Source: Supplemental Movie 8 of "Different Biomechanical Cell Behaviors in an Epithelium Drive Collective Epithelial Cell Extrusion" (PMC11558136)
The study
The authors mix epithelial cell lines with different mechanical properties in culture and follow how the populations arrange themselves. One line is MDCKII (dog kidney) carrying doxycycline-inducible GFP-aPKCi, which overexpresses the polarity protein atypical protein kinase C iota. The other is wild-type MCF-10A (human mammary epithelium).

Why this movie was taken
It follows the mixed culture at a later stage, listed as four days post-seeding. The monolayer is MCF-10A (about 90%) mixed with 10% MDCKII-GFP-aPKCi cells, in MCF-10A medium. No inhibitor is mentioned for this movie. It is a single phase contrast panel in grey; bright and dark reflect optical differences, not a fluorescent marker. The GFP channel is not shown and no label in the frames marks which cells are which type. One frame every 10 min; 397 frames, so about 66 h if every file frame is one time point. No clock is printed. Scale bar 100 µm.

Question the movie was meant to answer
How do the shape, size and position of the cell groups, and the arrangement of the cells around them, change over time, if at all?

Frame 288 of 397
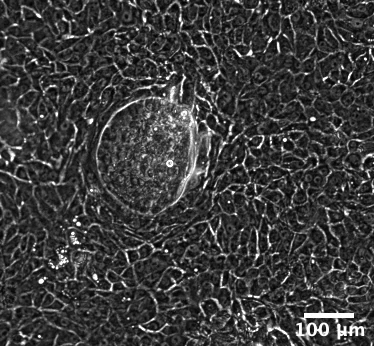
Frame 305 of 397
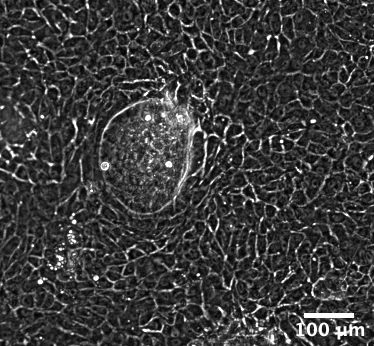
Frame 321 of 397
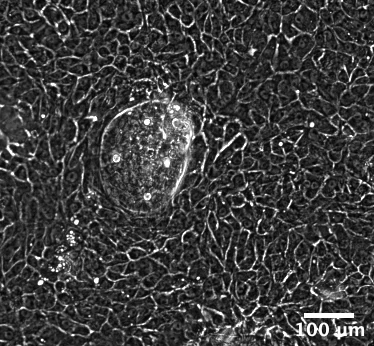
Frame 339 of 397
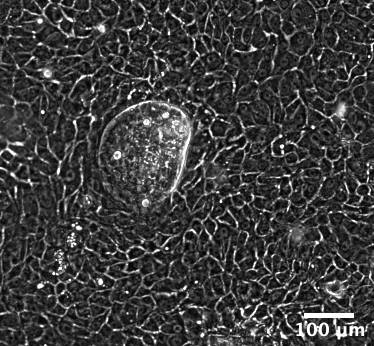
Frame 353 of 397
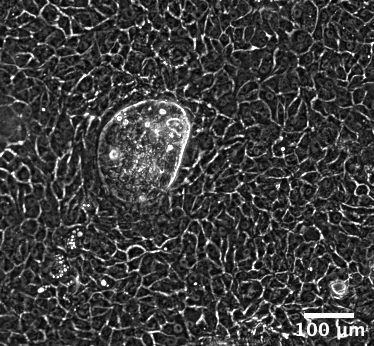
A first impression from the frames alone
Round bodies are strongly concentrated on the island, which simple settling does not explain. The notes read these bodies as loose cells settling from above, because they appear within one frame and out-of-focus bodies drift past. Yet on the sheets the island carries one clear sphere at frame 283, about three or four by 295-317 and roughly ten by 385-397. The surround holds only a few at any time, although the island covers only about 5% of the field. Uniform settling would leave most on the surround. The excess implies preferential sticking to island cells (for example exposed lateral membrane, or loose MDCK cells adhering to their own type), trapping at the height step, or local shedding from the crowded island. Late arrivals cluster at the border, where trapping or edge extrusion would act. If loose cells do adhere selectively, that would be a third-dimension sorting route that adds cells to the group.

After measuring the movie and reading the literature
Round bodies gather on a shrinking island
Round bodies gather on a shrinking island of kidney cells far more than on the breast cells around it; where a companion movie with a DNA dye lets their origin be followed, at least some are the island's own cells being squeezed out with collapsing nuclei.

What could not be tested comes first. Movie 8 has no GFP or viability dye and one frame per 10 min, so neither the identity nor the origin of its bodies can be settled. About eight of the eleven appearances I looked at arrive without a visible precursor, which speaks against reading local shedding from Movie 8 alone.

The reader's observation holds for this one island. At frame 386 I count about 12 bodies on the island or its rim out of 13 in focus, or out of 15-16 with defocused drifting bodies. The island fills about 5-7% of the field, so even scatter would leave about one. An automated count of sudden bright spots is at or below expectation before frame 230, about equal until then, and 6.6-fold above it at the end; it also fires on island texture and repeats, so I use it for trend only. Simple settling does not account for this.

The paper's DNA-dye film, Movie 11, is the best evidence on cause. Of about six bodies on or beside its island, three trace to two island nuclei. One nucleus condenses at the lower edge as a body bulges out (frames 38-42); another stretches at a fissure and breaks up as two bodies form (102-109). One body is ambiguous and two were not traced. These bodies form within one or two frames, so abrupt appearance in Movie 8 does not exclude extrusion. Two Movie 8 bodies also appear at the lower rim as it folds and breaks. Condensed nuclei occur on Movie 11's surround too.

I therefore favour local shedding at about 60%, with trapping as a likely helper: a released body in Movie 11 lodges again at the island edge. Selective sticking remains possible. Loose bodies cross the surround without staying, yet one stays there from about 363 to the end. Nothing shows that captured bodies add living cells; the one seen to return had a condensed nucleus.

Movie 4 shows similar bodies, but its islands cover most of the field. Movie 3's early island is almost free of them.

In the passages and Figures 2 and 3 that I read, the paper does not mention these bodies; Figures 1, 4 and the supplementary figures were not opened. Extrusion of crowded or dying epithelial cells is well known (PMC4337653). Only the setting, a delaminating island, is new. The deciding experiment is GFP plus a live/dead dye over frames 280-397 at shorter intervals.

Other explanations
1. Loose cells land and stick selectively to island cells: about 15%. For: about eight of eleven abrupt appearances in Movie 8; drifting bodies cross the surround at 334-351 without staying. Against: three of six Movie 11 bodies come from island nuclei; a body also stays on the surround from about 363 to 397. No GFP or adhesion test. 2. Trapping at the step or in fissures: about 20% as main cause, and a likely helper. For: late bodies line the rim; a released body in Movie 11 moves and lodges again at the island edge (56-64). Against: several early bodies sit well inside. 3. Uniform settling: under 3%, against about 12 of 13. 4. Rounded dividing cells: about 2%; bodies last hours and Movie 11 bodies have compact or broken nuclei. 5. Contrast artefact: mean brightness rises 50 to 65 and the island thickens, which inflates the automated score but not the hand-counted spheres.

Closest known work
Nearest opened: PMC4337653 (passages): crowded epithelia extrude cells that later die, and apoptotic cells are extruded. Same process; it concerns uniform layers, not a confined, delaminating island. Source paper PMC11558136 (opened): single MDCKII-aPKCi extrusion from MDCKII-WT and collective extrusion from MCF-10A. What is left as new is only the setting: individual shedding from an island that is itself delaminating. Abstracts only: PMC4914932 and PMC7078805, active-YAP MDCK cells extruded among normal MDCK; PMC5158079, extruded apoptotic cells sitting on a polarized epithelium. Three searches returned nothing on selective capture of loose cells as a sorting route, which is a narrow search.

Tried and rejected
Hessian blob and disc-minus-sector detectors: rejected, dominated by cell junctions. First event detector run gave no output, rerun as a check. Event residence times not used, because they follow any bright pixel. DNA threshold labelling merged nuclei; crops used instead, with no calibrated intensity ratio. Movie 4: late bodies lie mostly on MDCK-like islands, but those cover most of the field, so no excess claimed. Movie 11 surround also holds bright condensed nuclei away from the island, so dying cells are not confined to the island. Withdrawn from my first draft: that two spots enlarge in place at 254-272; the second appears by 260 after a bright streak at 258.

